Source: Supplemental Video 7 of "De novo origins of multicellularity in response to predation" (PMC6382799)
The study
The authors kept outcrossed populations of the single-celled green alga Chlamydomonas reinhardtii for 50 weekly transfers, with or without the filter-feeding predator Paramecium tetraurelia. They then isolated clonal strains and compared their life cycles, in the absence of predators.

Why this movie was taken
It is one of a set of nine time-lapses, one strain each, used to describe how each strain grows and reproduces. This one is strain B2-11, from population B2, which was kept with the predator. No predator is in the well. Cells grow in liquid TAP medium in a well of a 96-well plate, with the view near the centre of the bottom. A single panel of transmitted light at 200x; no stain or fluorescent marker, and the green is the algae's own colour. The methods give one image every 30 min for 72 h; the file has 91 frames, so its exact span and frame interval are unsure. No clock or scale bar; C. reinhardtii cells are about 10 µm across.

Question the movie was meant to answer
How does this strain grow and reproduce over time, and what happens to the cells after they divide?

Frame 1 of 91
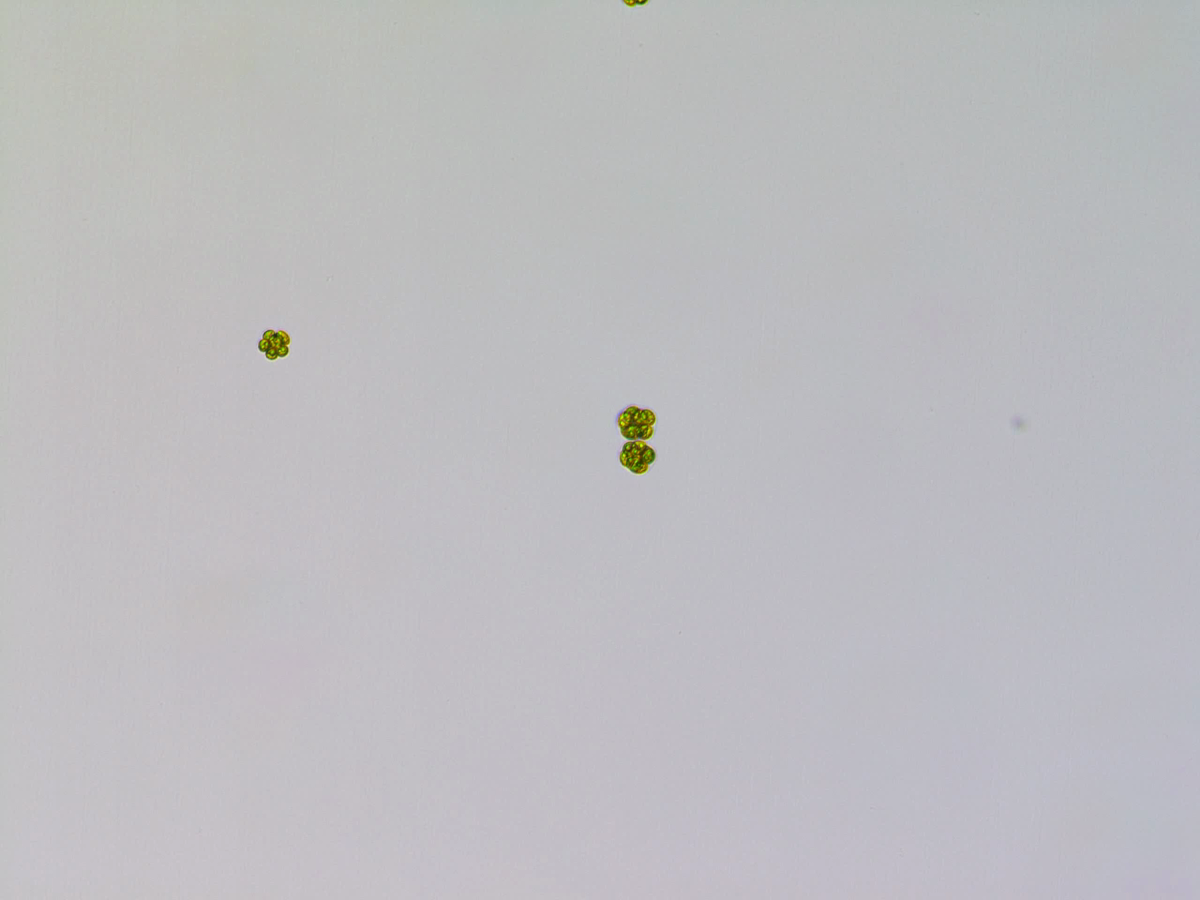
Chlamydomonas normally lives as single cells, each with one cup-shaped chloroplast, two flagella and a glycoprotein wall. In other work on this alga, a cell grows several-fold, resorbs its flagella, then divides a few times in quick succession (multiple fission), leaving 2, 4, 8 or 16 daughters inside the mother wall. The daughters secrete a lytic enzyme that digests this wall, and they swim apart. TAP supplies acetate, so growth does not depend on light alone. The movie tests whether a strain from a predator-exposed population still completes that release, or keeps its daughters together as groups that would be harder for a filter feeder to swallow.

At the start this strain is already in groups: three compact clusters, two of them touching, and a fourth cut off at the edge of the view, with no single cells in focus. Each cluster shows about six or more rounded, chlorophyll-rich cells packed against one another, and more probably lie beneath, so eight-celled groups from three rounds of division are plausible. The cells in the touching pair look slightly larger, so they have perhaps grown further since dividing. One frame cannot tell daughters awaiting hatching from a lasting colony, nor clonal groups from aggregates; what the cells do next will.

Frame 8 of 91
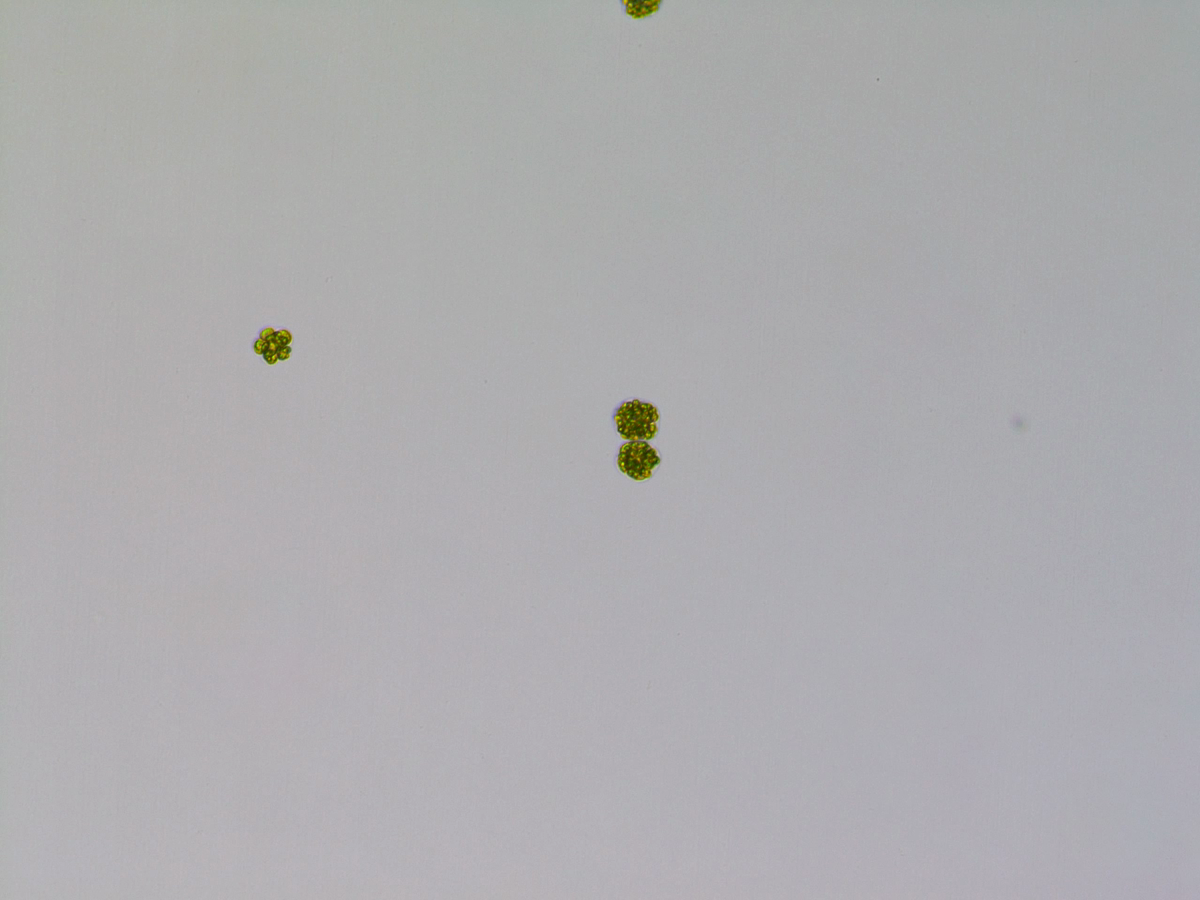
The cells of the touching pair are dividing again without having separated, so these groups are not simply daughters about to hatch. The pair first swells while its large, rounded cells stay distinct. From about frame 5, those cells give way to many smaller ones, and by now both clusters are finely lobed, with too many overlapping cells to count. The clusters have widened by about a fifth since the start and did not stop widening while cells cleaved, so some cells probably keep growing while others divide. The cells within each cluster divide nearly together, probably because sisters of the same age reach division size together.

The isolated cluster lags only slightly. Its five large rim cells have enlarged, and by now one of them is notched into two, so it too is entering division; its delay fits smaller starting cells. The group at the view's edge also now shows small cells, though more of it has come into view.

No cells are seen joining or leaving, so this growth is by division, not aggregation. Retained mother walls probably hold the cells together, but walls are not resolved here, and the new daughters could still hatch.

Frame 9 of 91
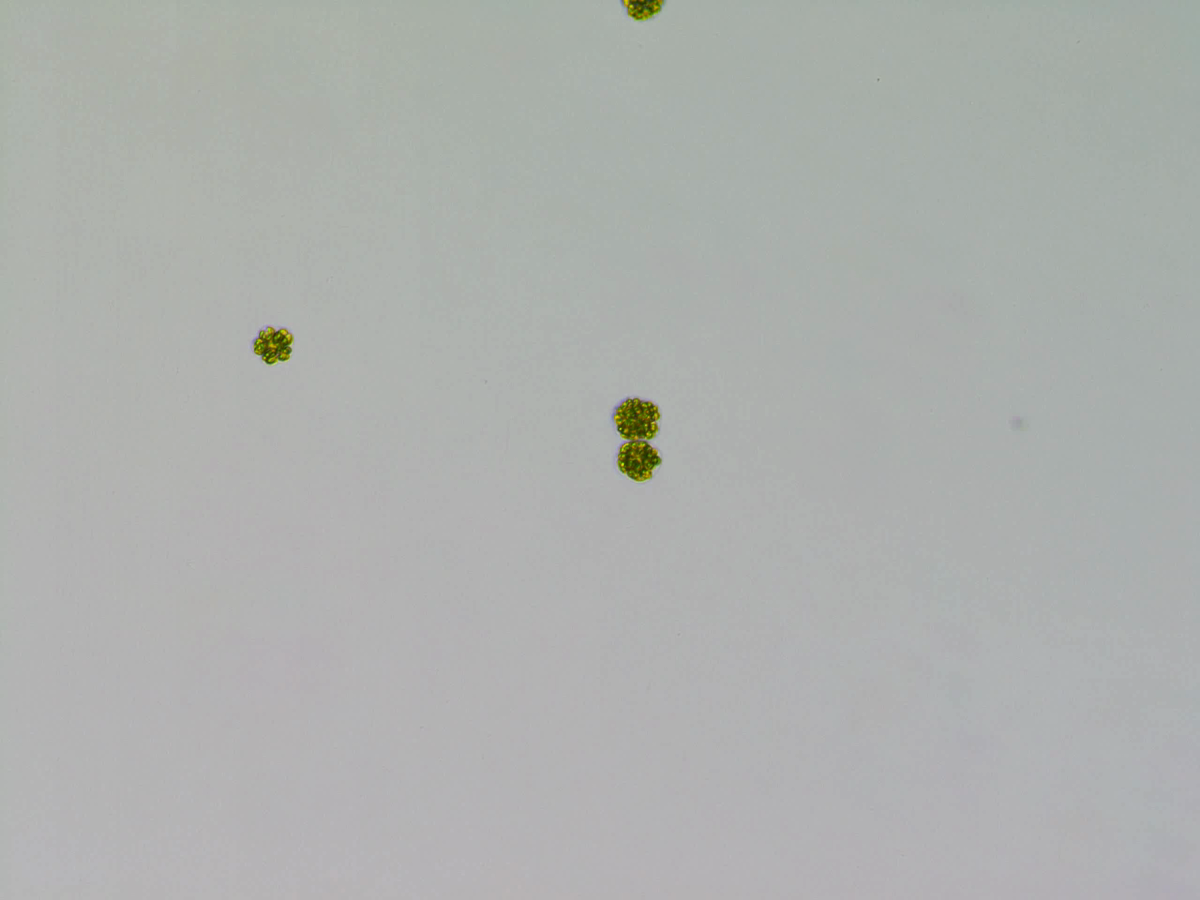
The isolated cluster is now dividing: within this single interval, furrows appear in most of its five large rim cells, including the one already notched, and rounded lobes give way to twos and threes of smaller, tightly held daughters. Its cells cleave almost together, as the pair's did a few frames earlier, so its delay was short and probably reflects smaller starting cells. The daughters keep their mother's place on the rim, as expected if each mother wall still encloses them.

The touching pair does not visibly change. Its clusters stay compact and finely lobed, with no cells coming loose and no swimmers in the medium around them, so the new daughters have not hatched. This does not yet show that hatching has failed: in ordinary Chlamydomonas, daughters also stay inside the mother wall for a while after their last division, as they rebuild flagella and secrete the lytic enzyme.

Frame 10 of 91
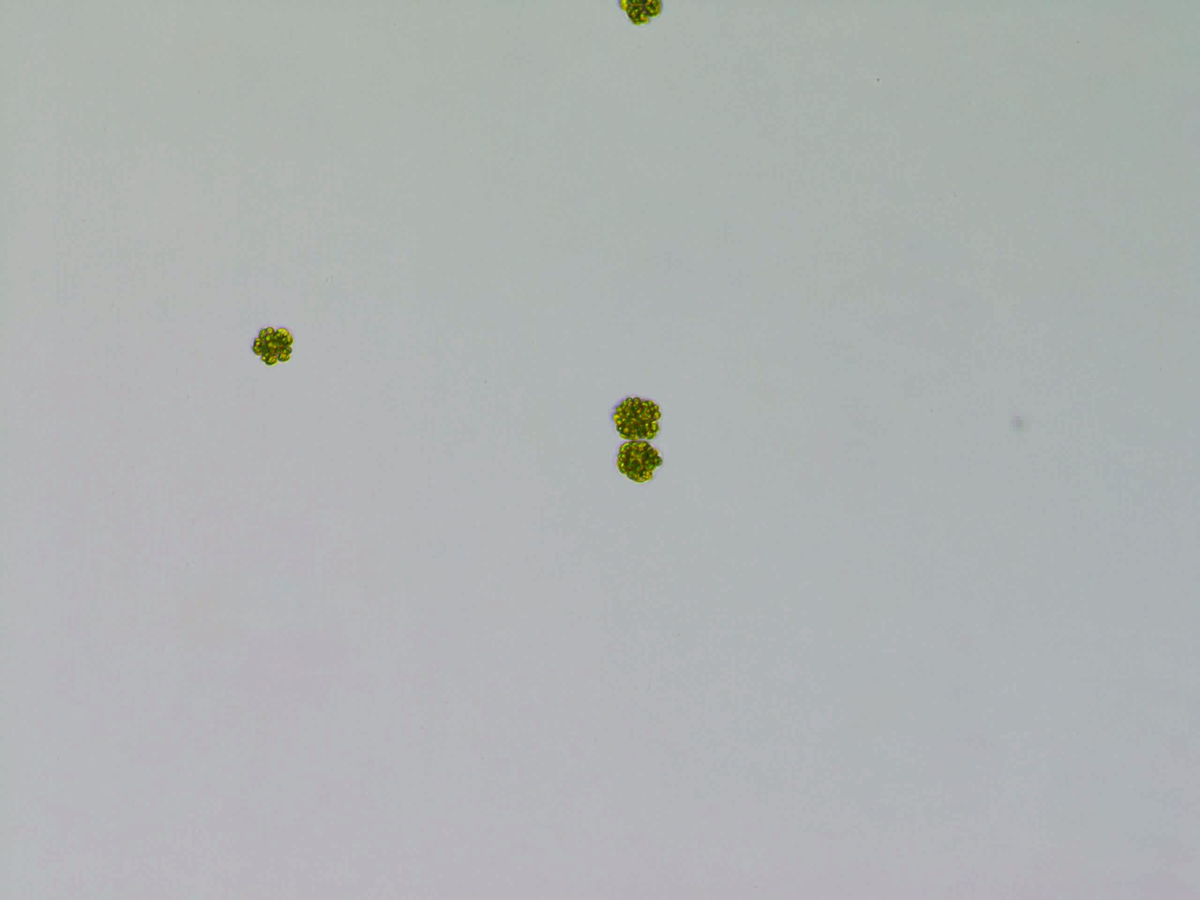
The isolated cluster carries its division further over this interval. Furrows deepen, and most of its former five large rim cells now show as two or more smaller cells side by side, so its rim holds roughly twice as many cells as two frames ago; more may lie beneath. The daughters stay in contact in their mothers' places, and none is seen leaving. The division follows the pair's by only about three frames, so the clusters are slightly out of step, as expected if each divides when its own cells reach sufficient size.

The touching pair stays finely lobed and intact. The medium around the groups holds no daughters in focus, although fast swimmers could be missed in stills taken this far apart. The pair has now held its daughters for several frames since they became visible, which makes retention somewhat more likely, but a normal pause before wall digestion is not yet excluded.

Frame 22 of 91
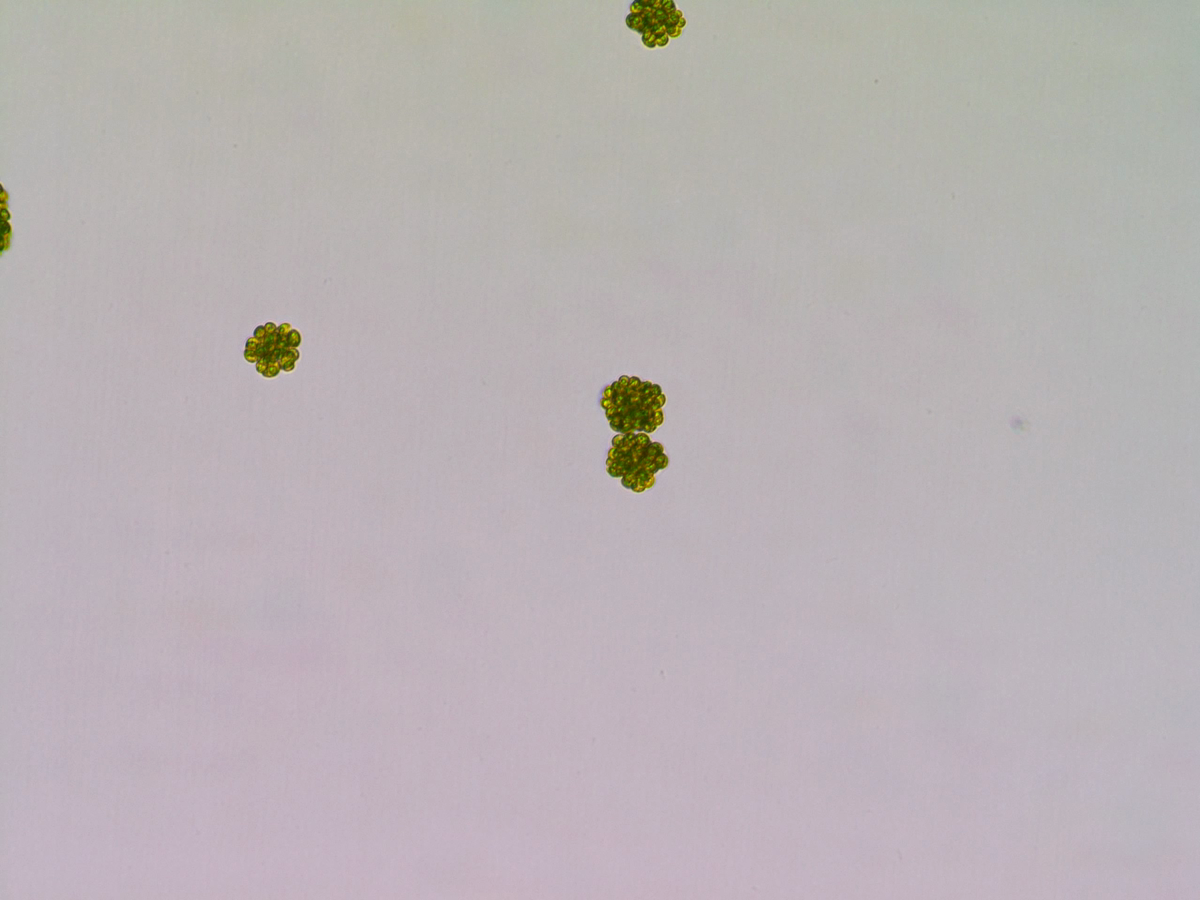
The daughters in all three central clusters are now growing while still attached, so a normal pause before hatching no longer explains why they stay together. The touching pair widens steadily by roughly a third, which would more than double its volume if it expands equally in depth. Its rim cells become larger and rounder with no obvious new burst of division, as expected of cells back in growth phase, using light and acetate to build cytoplasm and chloroplast.

The isolated cluster finishes its division by about frame 12, when roughly ten rim cells stand where there were five. Those daughters then swell in place as the cluster widens by nearly 40%, so it has gone through the same sequence as the pair: divide, retain, regrow. By now one rim family shows internal clefts, perhaps the start of another round.

No cells leave any cluster. Probably the mother walls are incompletely digested, or stretch or tear yet still hold the cells, though shared matrix could do the same. Another group appears at the view's edge by frame 18, through growth, drift or both.

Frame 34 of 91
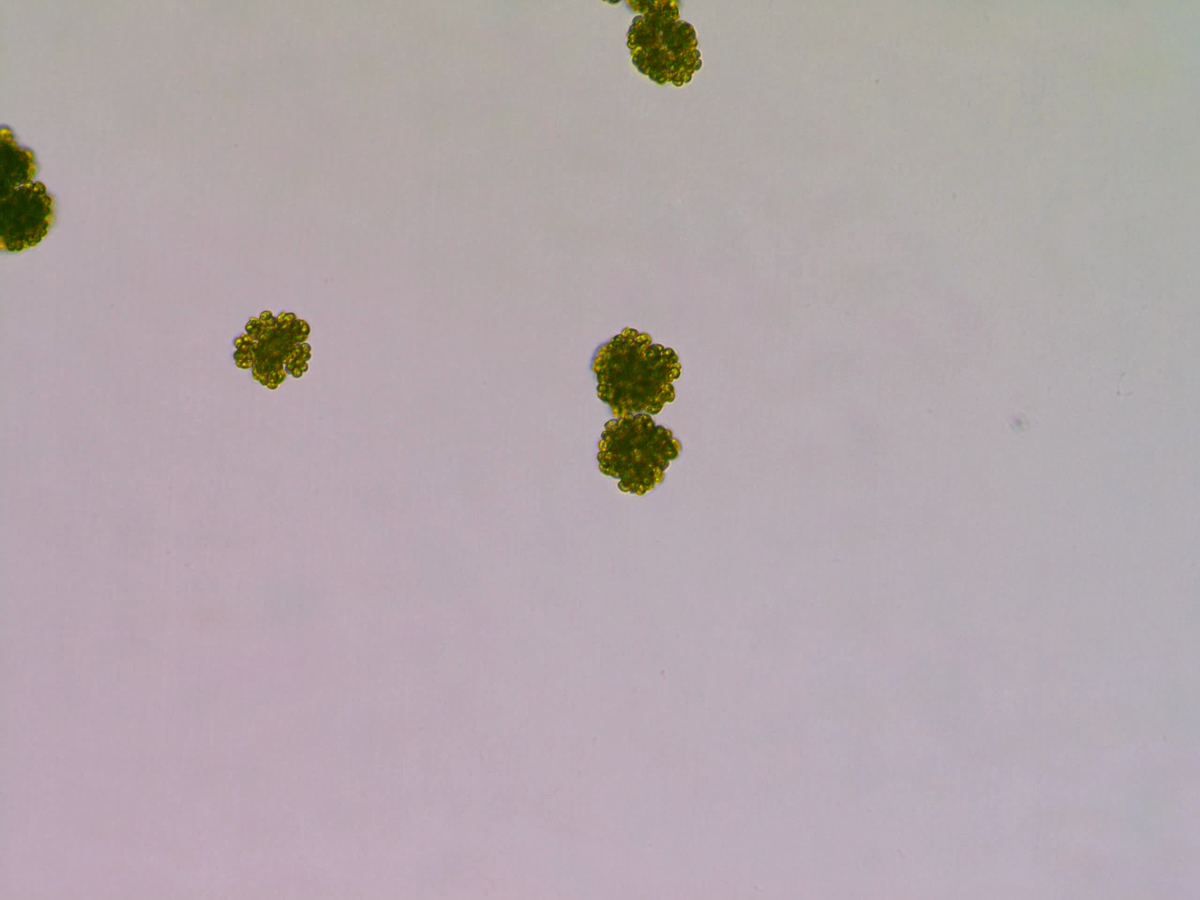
The isolated colony goes through a second visible round of division without releasing its cells. From about frame 23, one rim family breaks up into small cells; neighbouring families follow by about frame 26, and others only around frames 28 to 31. This round is thus less synchronous than the first, probably because daughters in different positions or of different sizes reach division size at different times. By now notches separate knots of small cells. Each knot is probably the daughters of one mother cell or of a few sisters, still held together by walls or their remnants. Such nested families fit clonal growth and argue against aggregation.

The touching pair has probably divided again too: its rim cells are smaller than at frame 22, and its centres absorb more light, as expected of more chlorophyll-bearing layers. All three colonies widen by just over a third, so growth continues alongside division. As the pair enlarges, its centres move apart while its edges stay in contact.

The edge groups now each show two joined masses, but whether one colony split or neighbours came into view is unclear. No cells are seen leaving, so retention now spans successive division rounds.

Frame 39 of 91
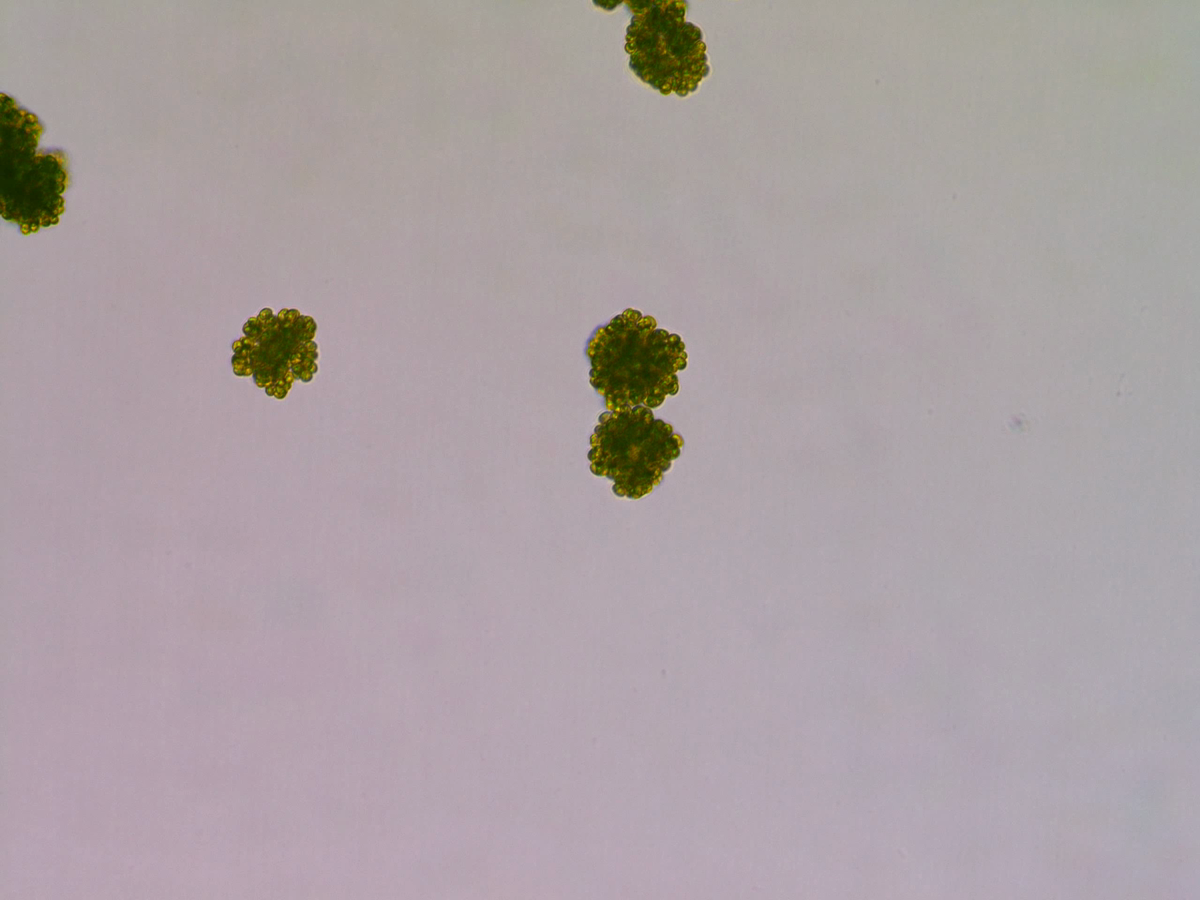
The colonies are mainly back in growth phase, with the daughters from the last round swelling in place. In the isolated colony the small cells within each knot become larger and rounder, and the notches between knots narrow as neighbouring families fill the gaps, so those notches were not the start of the colony breaking up. All three central colonies widen gradually by about 15%, roughly half again in volume if depth keeps pace. That is close to the earlier rate, so light, acetate and nutrients are probably not yet limiting.

The touching pair's rim cells also look plumper, with no clear new burst of division, though divisions inside the dense centres would be hidden. As each colony expands, their centres are again pushed apart while contact persists.

The two masses at the side edge shift together, which suggests they are physically joined, perhaps pushed by growth outside the view. No cells are seen leaving, so attachment outlasts another regrowth phase.

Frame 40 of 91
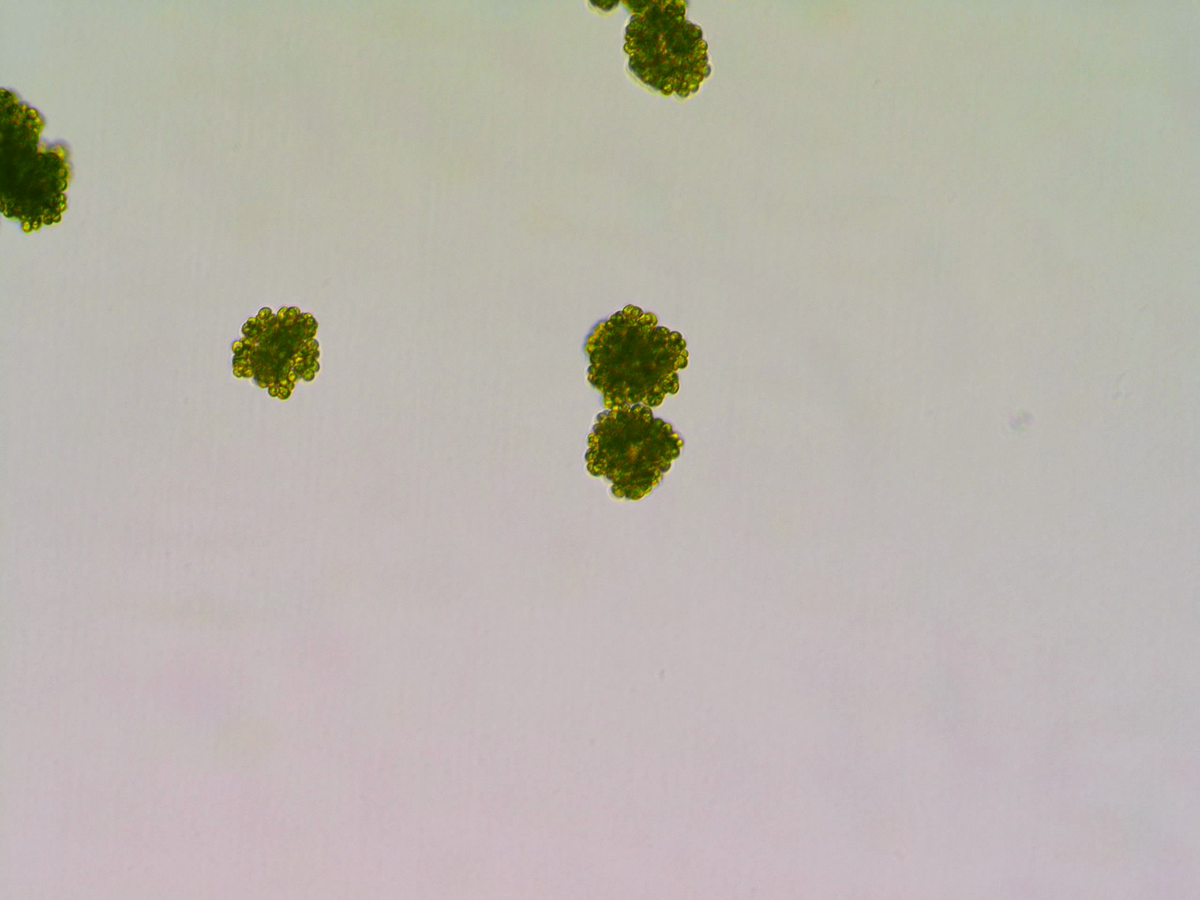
The colonies stay in growth phase with no clear change over this single interval. The same knots of rim cells can be matched in the isolated colony and in the touching pair, with their neighbours unchanged, so the cells are held firmly in place rather than sliding past one another. Any widening is too small to separate from a slight change in focus and lighting, which is expected if growth continues at its recent gradual pace.

Some rim cells in the isolated colony now show more internal detail. This could be early cleavage, but sharper focus on the chloroplasts would look the same, so a new division round is not established. A thin pale border beside the colony at the upper edge is likewise probably refraction, and does not reveal a retained mother wall.

No cells are seen leaving, and the pair remains in contact.

